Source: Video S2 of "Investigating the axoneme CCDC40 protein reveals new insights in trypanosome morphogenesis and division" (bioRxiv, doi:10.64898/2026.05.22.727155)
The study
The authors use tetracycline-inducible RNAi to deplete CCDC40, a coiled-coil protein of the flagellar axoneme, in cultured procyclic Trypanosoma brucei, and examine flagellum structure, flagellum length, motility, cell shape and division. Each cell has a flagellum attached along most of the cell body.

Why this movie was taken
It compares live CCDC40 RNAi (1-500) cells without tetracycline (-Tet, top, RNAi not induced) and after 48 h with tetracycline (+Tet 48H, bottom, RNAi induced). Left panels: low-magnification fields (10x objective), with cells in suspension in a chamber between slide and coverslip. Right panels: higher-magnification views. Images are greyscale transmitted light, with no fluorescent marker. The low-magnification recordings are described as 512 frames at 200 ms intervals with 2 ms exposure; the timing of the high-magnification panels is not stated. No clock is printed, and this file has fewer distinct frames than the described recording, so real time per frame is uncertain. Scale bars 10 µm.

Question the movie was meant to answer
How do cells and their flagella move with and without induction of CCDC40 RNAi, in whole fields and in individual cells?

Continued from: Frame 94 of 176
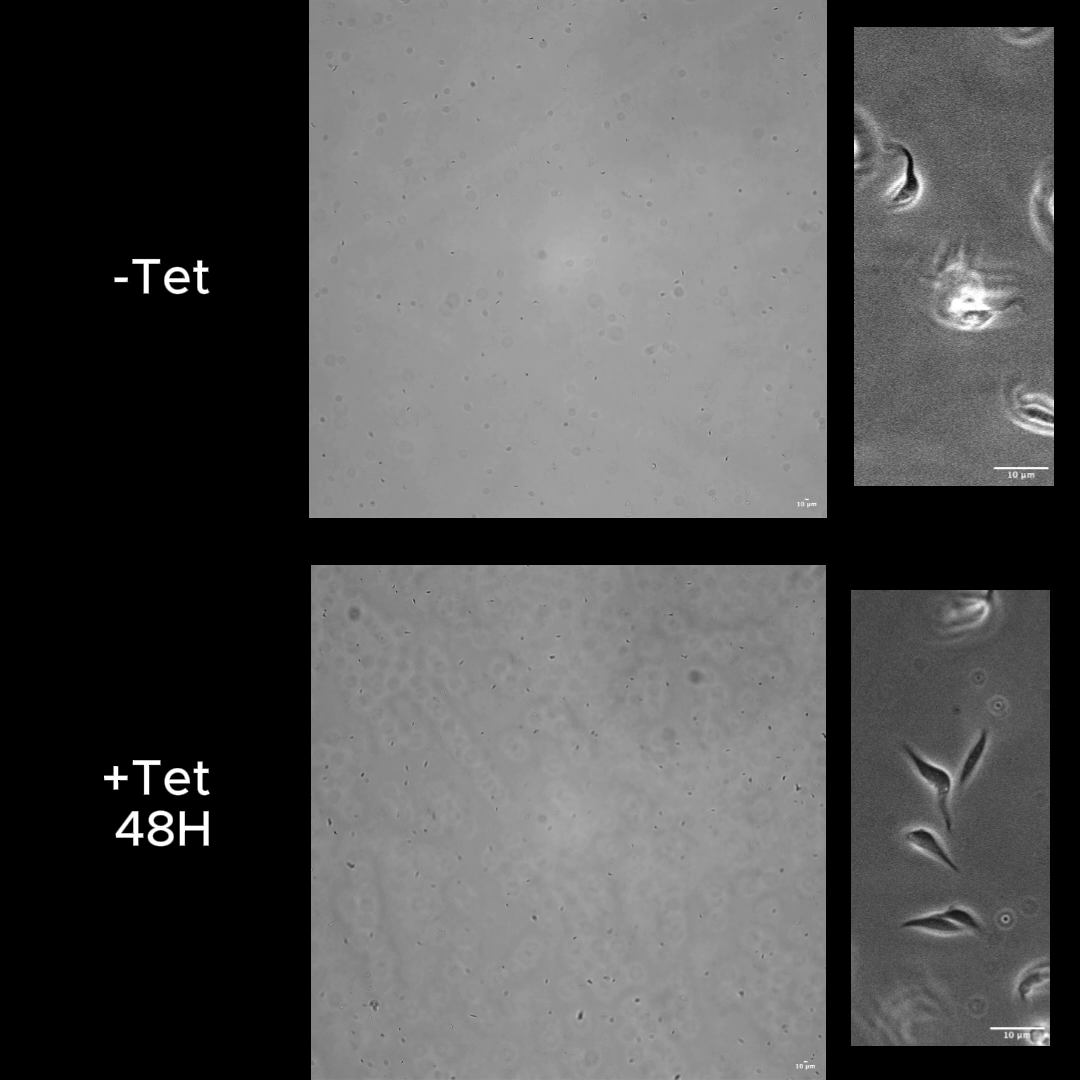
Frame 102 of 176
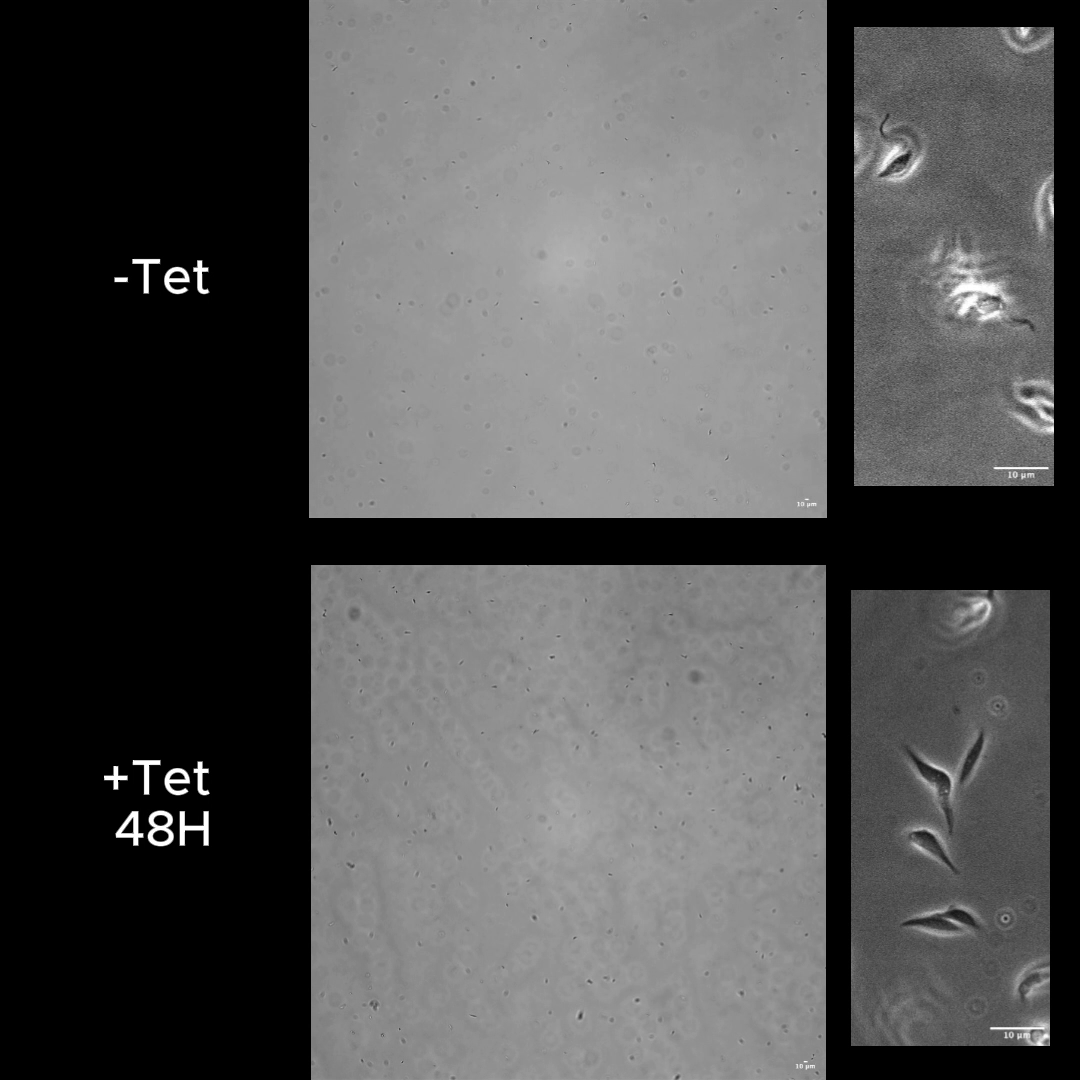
The tracked uninduced cell swims on, its flagellum bending the slender anterior while the attached body rocks behind. The body first leans obliquely as the anterior slips partly out of focus. The pointed posterior then swings about 7-8 µm to the other side, and a thin hooked thread, probably the anterior tip with its flagellum, reappears ahead. Tip and rear both finish about 5-6 µm farther along the path, so most of this gain is travel, not just extension.

The thin projection on the central blurred cell persists, forms an S, then sharpens and swings outward. This supports an actively bending flagellar end. The lower-edge cell changes from a single streak to a forked outline, probably by rolling.

After CCDC40 RNAi, the kinked cell keeps its bend and its tail shifts by only about 1 µm, while the upper-edge cell shifts between compact lobed forms. The slender cell beside the kinked one turns slightly, its far tip moving about 0.6 µm. The overlapping bodies stay together. In the wide fields, focused uninduced cells shift by a median of about 1.2 µm, induced cells by about 0.2 µm.

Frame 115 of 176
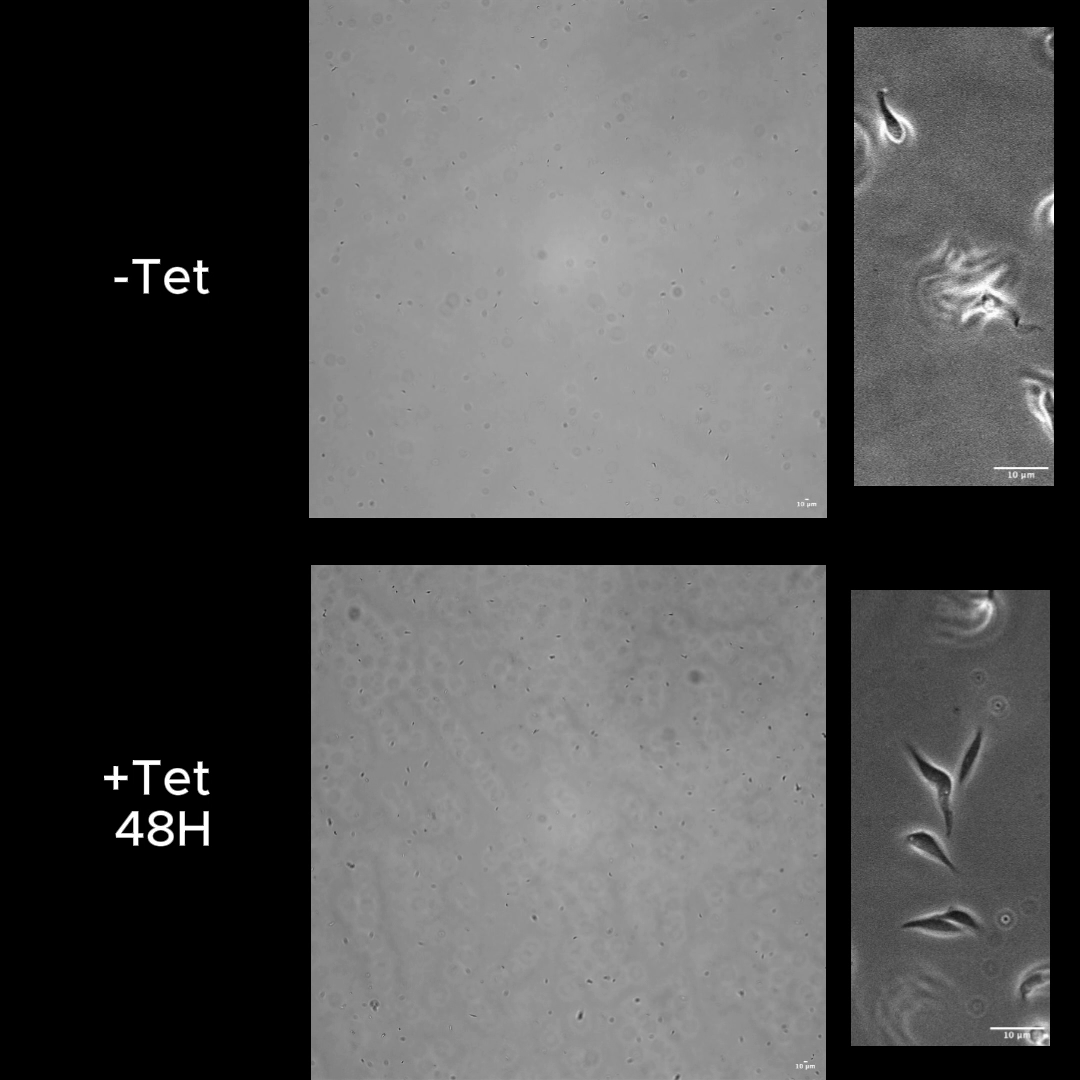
The tracked uninduced cell keeps swimming with its slender, probable anterior leading, and its body now rocks to alternate sides over three successive distinct steps. The rear points one way, swings across, swings back and crosses again, while the anterior curves, thins to a wavy thread and then straightens. Such alternation fits repeated flagellar bends with body recoil or rolling, although sampling may hide beats between steps. The tip finishes about 4-5 µm farther along; the rear gains more, partly by rounding up as it tilts.

The central cell's projection lengthens straight out of the halo, then bends sharply near its end, supporting an active flagellar end. Its blurred neighbour briefly curls into a bright ring before spreading again.

After CCDC40 RNAi, the kinked cell and the overlapping bodies barely change across these steps. The upper-edge cell curls from lobes into a crescent and then opens into a fan, so deformation without evident travel continues. The wide fields separate the two conditions: focused uninduced cells shift by a median of about 1.9 µm, whereas most induced cells hold position to about 0.2 µm and only a few creep 3-4 µm.

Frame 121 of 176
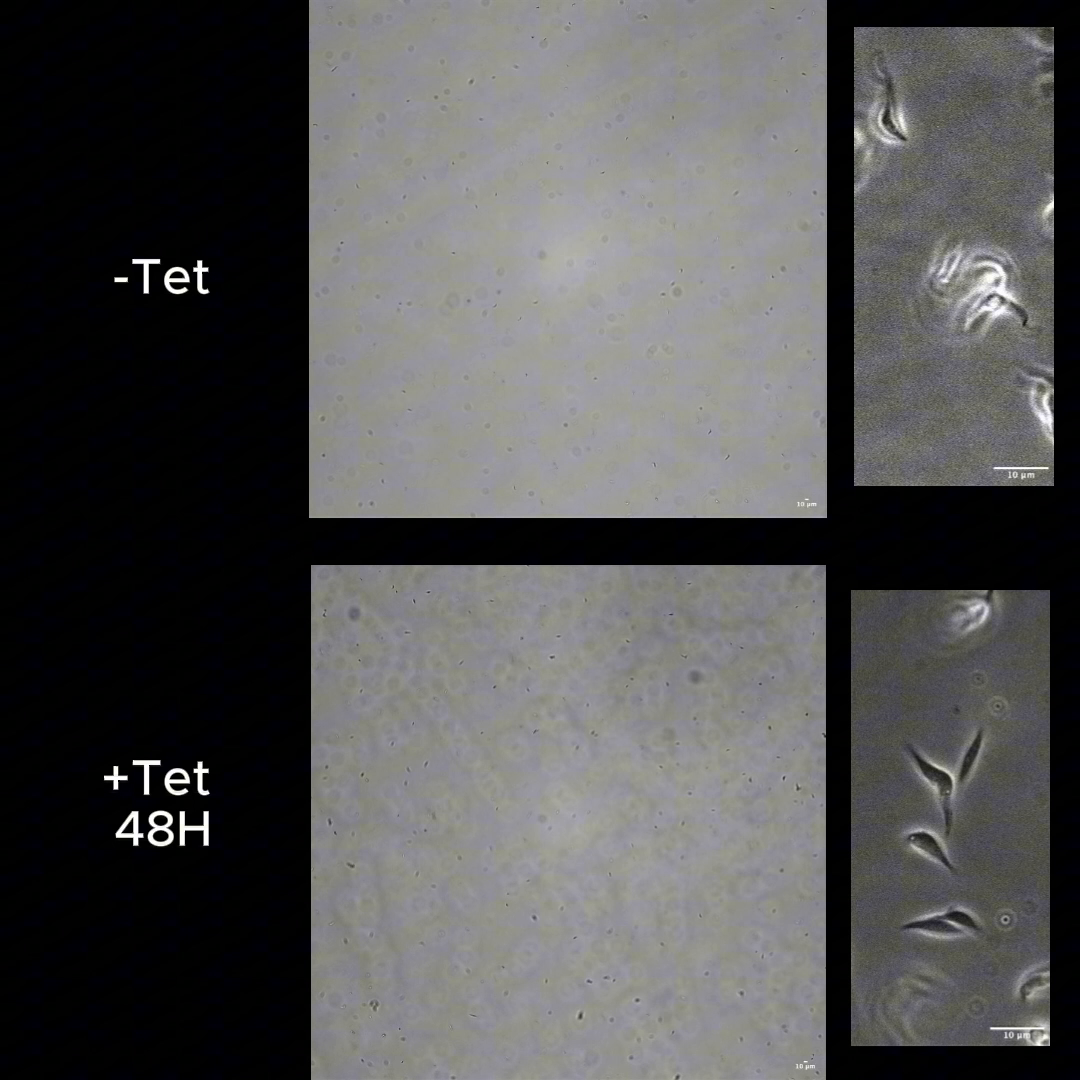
The tracked uninduced cell extends its slender, probable anterior in the single distinct step here, as its flagellum keeps bending and turning the attached body. Its tip reaches about 7 µm farther along the path as a wavy thread, while the rounded rear narrows to a point without clearly advancing. This is therefore mostly the cell tilting back into the focal plane, or straightening, rather than travel. The central cell's projection loses its thin sideways end and curves into a short hook, another change in bend near a probable flagellar tip, although part may have left focus. The halo at the edge beside the tracked cell breaks up, so that cell, which hardly changed earlier, probably moves too.

After CCDC40 RNAi, the upper-edge cell compacts from its fan again, while the kinked cell and overlapping bodies hold their shapes and places. Repeated reshaping in one region suggests activity with little propulsion, but one step cannot exclude drift or tilting. In the wide fields, even this one step moves focused uninduced cells by a median of about 1.1 µm and induced cells by only about 0.1 µm.

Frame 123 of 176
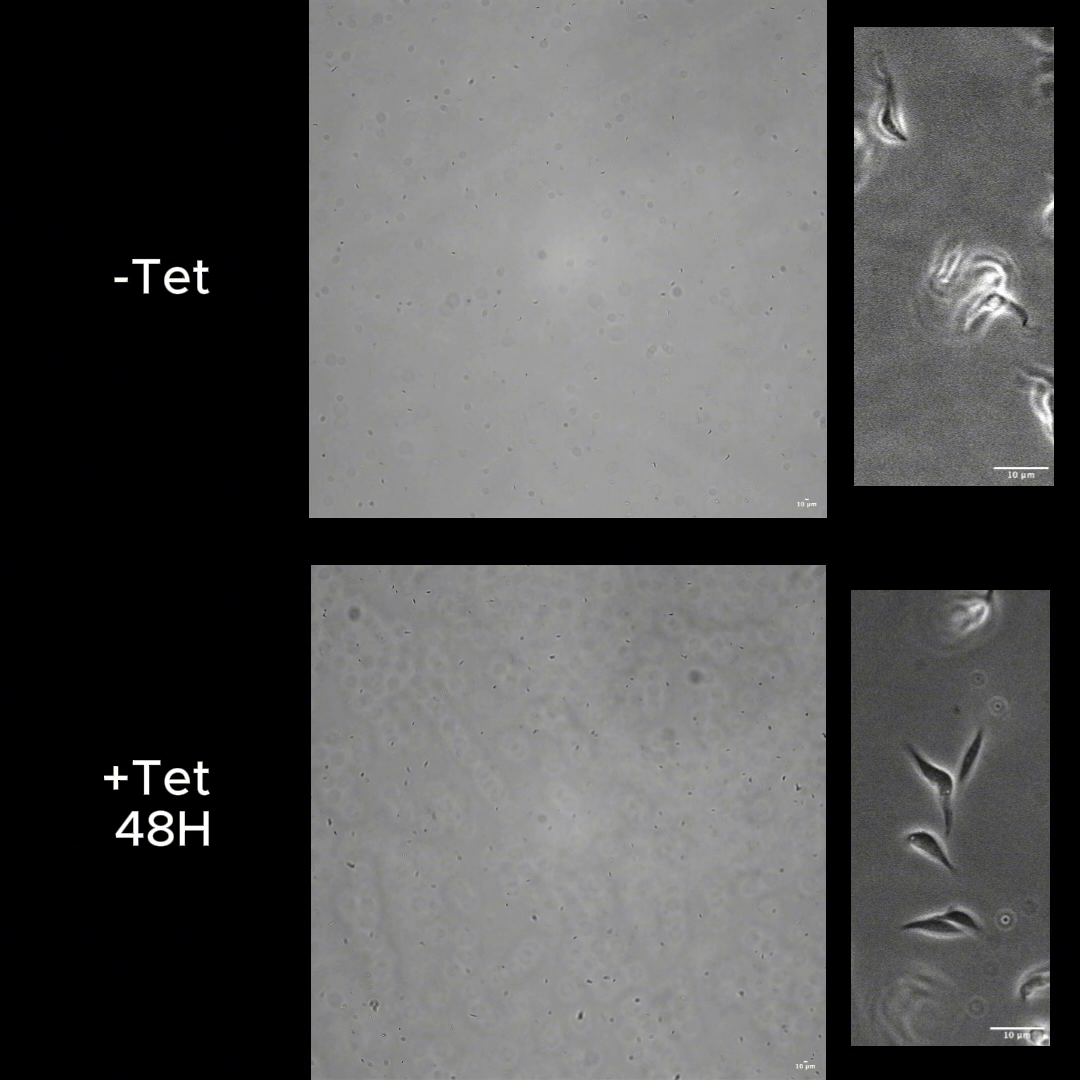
Neither population visibly changed over this interval. The tracked uninduced cell keeps its wavy anterior thread and pointed rear exactly as they were, and the central cell's projection keeps the same short hook. Because these cells reshaped at the last distinct step, and beating procyclic cells would not all stop together, the file is probably repeating an image again; the overall tint shift is only encoding.

The CCDC40-depleted cells also hold their poses, including the kinked cell, the overlapping bodies and the compact upper-edge cell. Their stillness here therefore says nothing about how well their axonemes beat, and it cannot show whether the overlapping bodies are joined. Cells in both wide fields stay in place too, so swimming there remains untested over this interval.

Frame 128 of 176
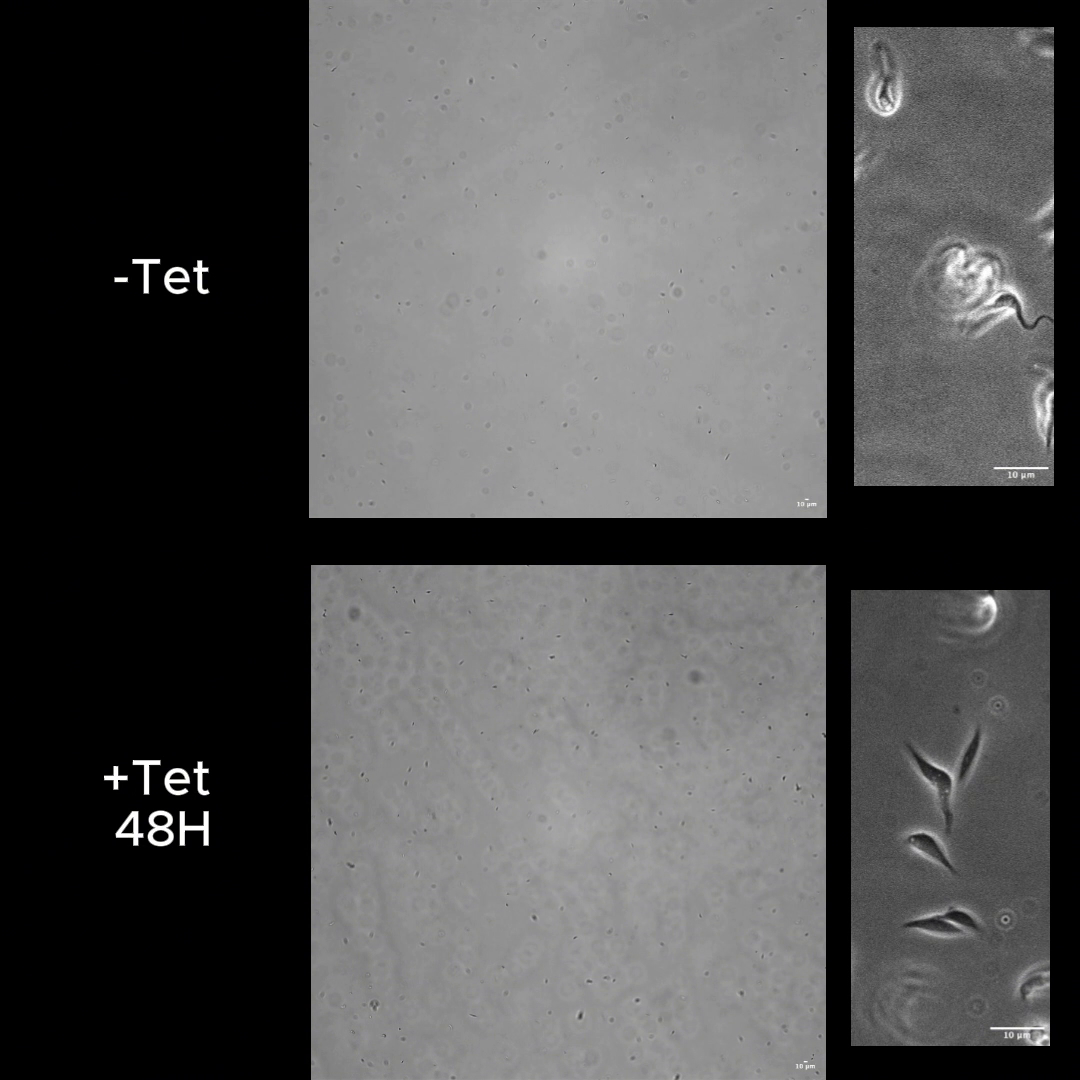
The central uninduced cell gives the clearest view so far of a travelling-wave shape. Over two distinct steps, its short hooked projection lengthens into a wavy thread, then deepens into opposite curves beyond a sharp bend near the body. The tip reaches the edge of view, at least 4 µm past its earlier position. Several bends coexisting along one thread fit an actively beating axoneme in a slender anterior end, although part of the gain may be refocusing, and wave direction is still unreadable. The tracked cell curls its anterior as its body swings across, then turns compact and nearly end-on. Its rear gains about 5 µm but its tip only 1-2 µm, so tilting explains much of this.

After CCDC40 RNAi, the kinked cell and the overlapping bodies hold their places. The upper-edge cell curls into a bright crescent and the lower blurred pattern shifts, so out-of-focus cells still move without evident propulsion. In the wide fields, focused uninduced cells shift by a median of about 1.5 µm, induced cells by about 0.2 µm.

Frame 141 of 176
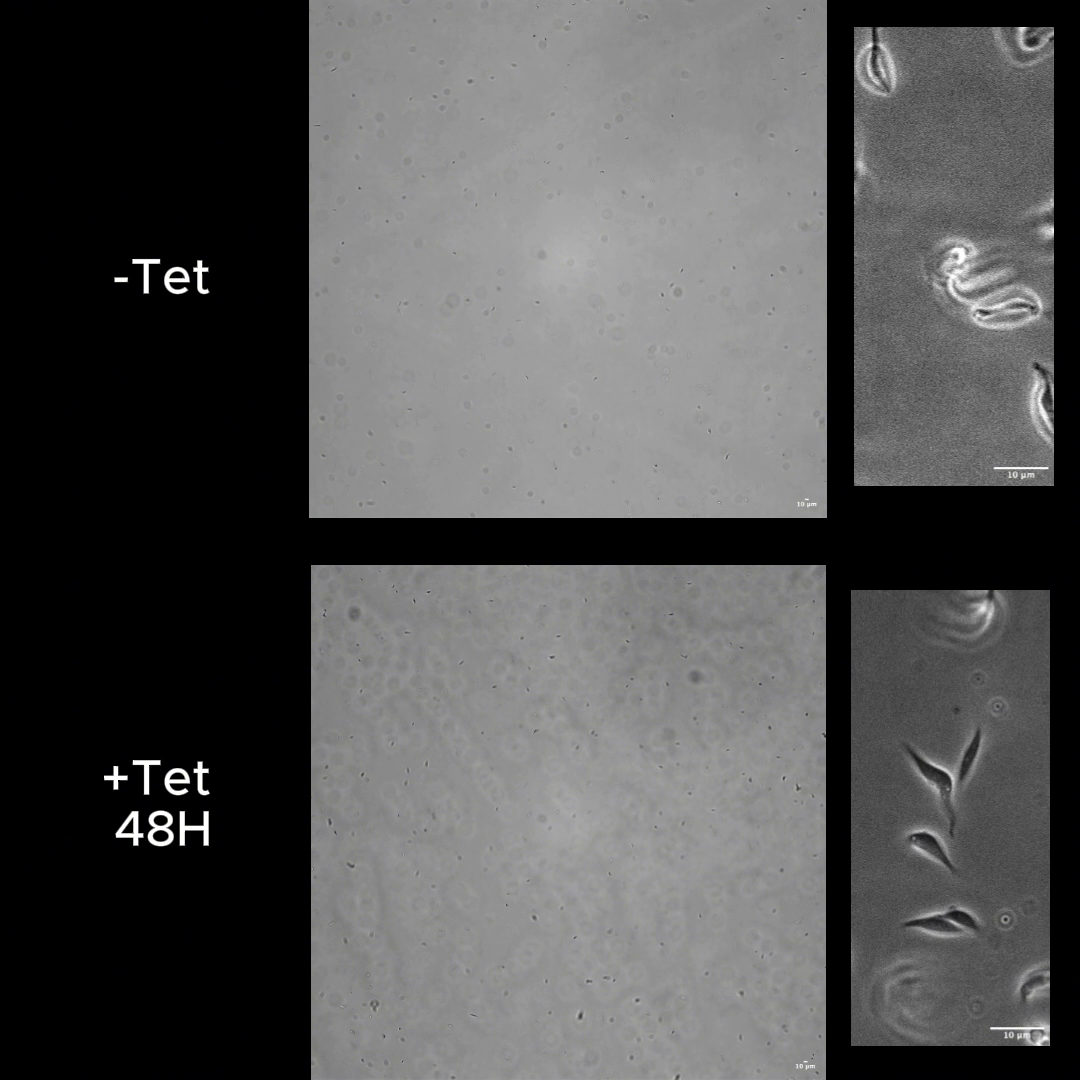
The tracked uninduced cell swims on tip first as its axoneme bends the slender, probable anterior end. Over three distinct steps, that end throws a wavy thread, tilts with the body and straightens, its tip now beyond the edge of view. The rear finishes about 3-4 µm farther along the path, so travel continues, with some of it perhaps tilting.

The central cell withdraws its projection without retreating much. Its wavy thread shortens to a hooked end as a spindle body comes into focus behind it, and then only a straight, haloed body remains. The anterior has probably tilted out of the focal plane, since a flagellum would not shorten this way between beats. The lower-edge cell again puts out a thin, changing end.

After CCDC40 RNAi, the kinked cell shifts its tips by under 1 µm and the overlapping bodies stay together. The upper-edge cell opens from a crescent into a fan, still without evident travel. In the wide fields, focused uninduced cells shift by a median of about 2.2 µm and induced cells by about 0.2 µm, although a few induced cells move about 4 µm.

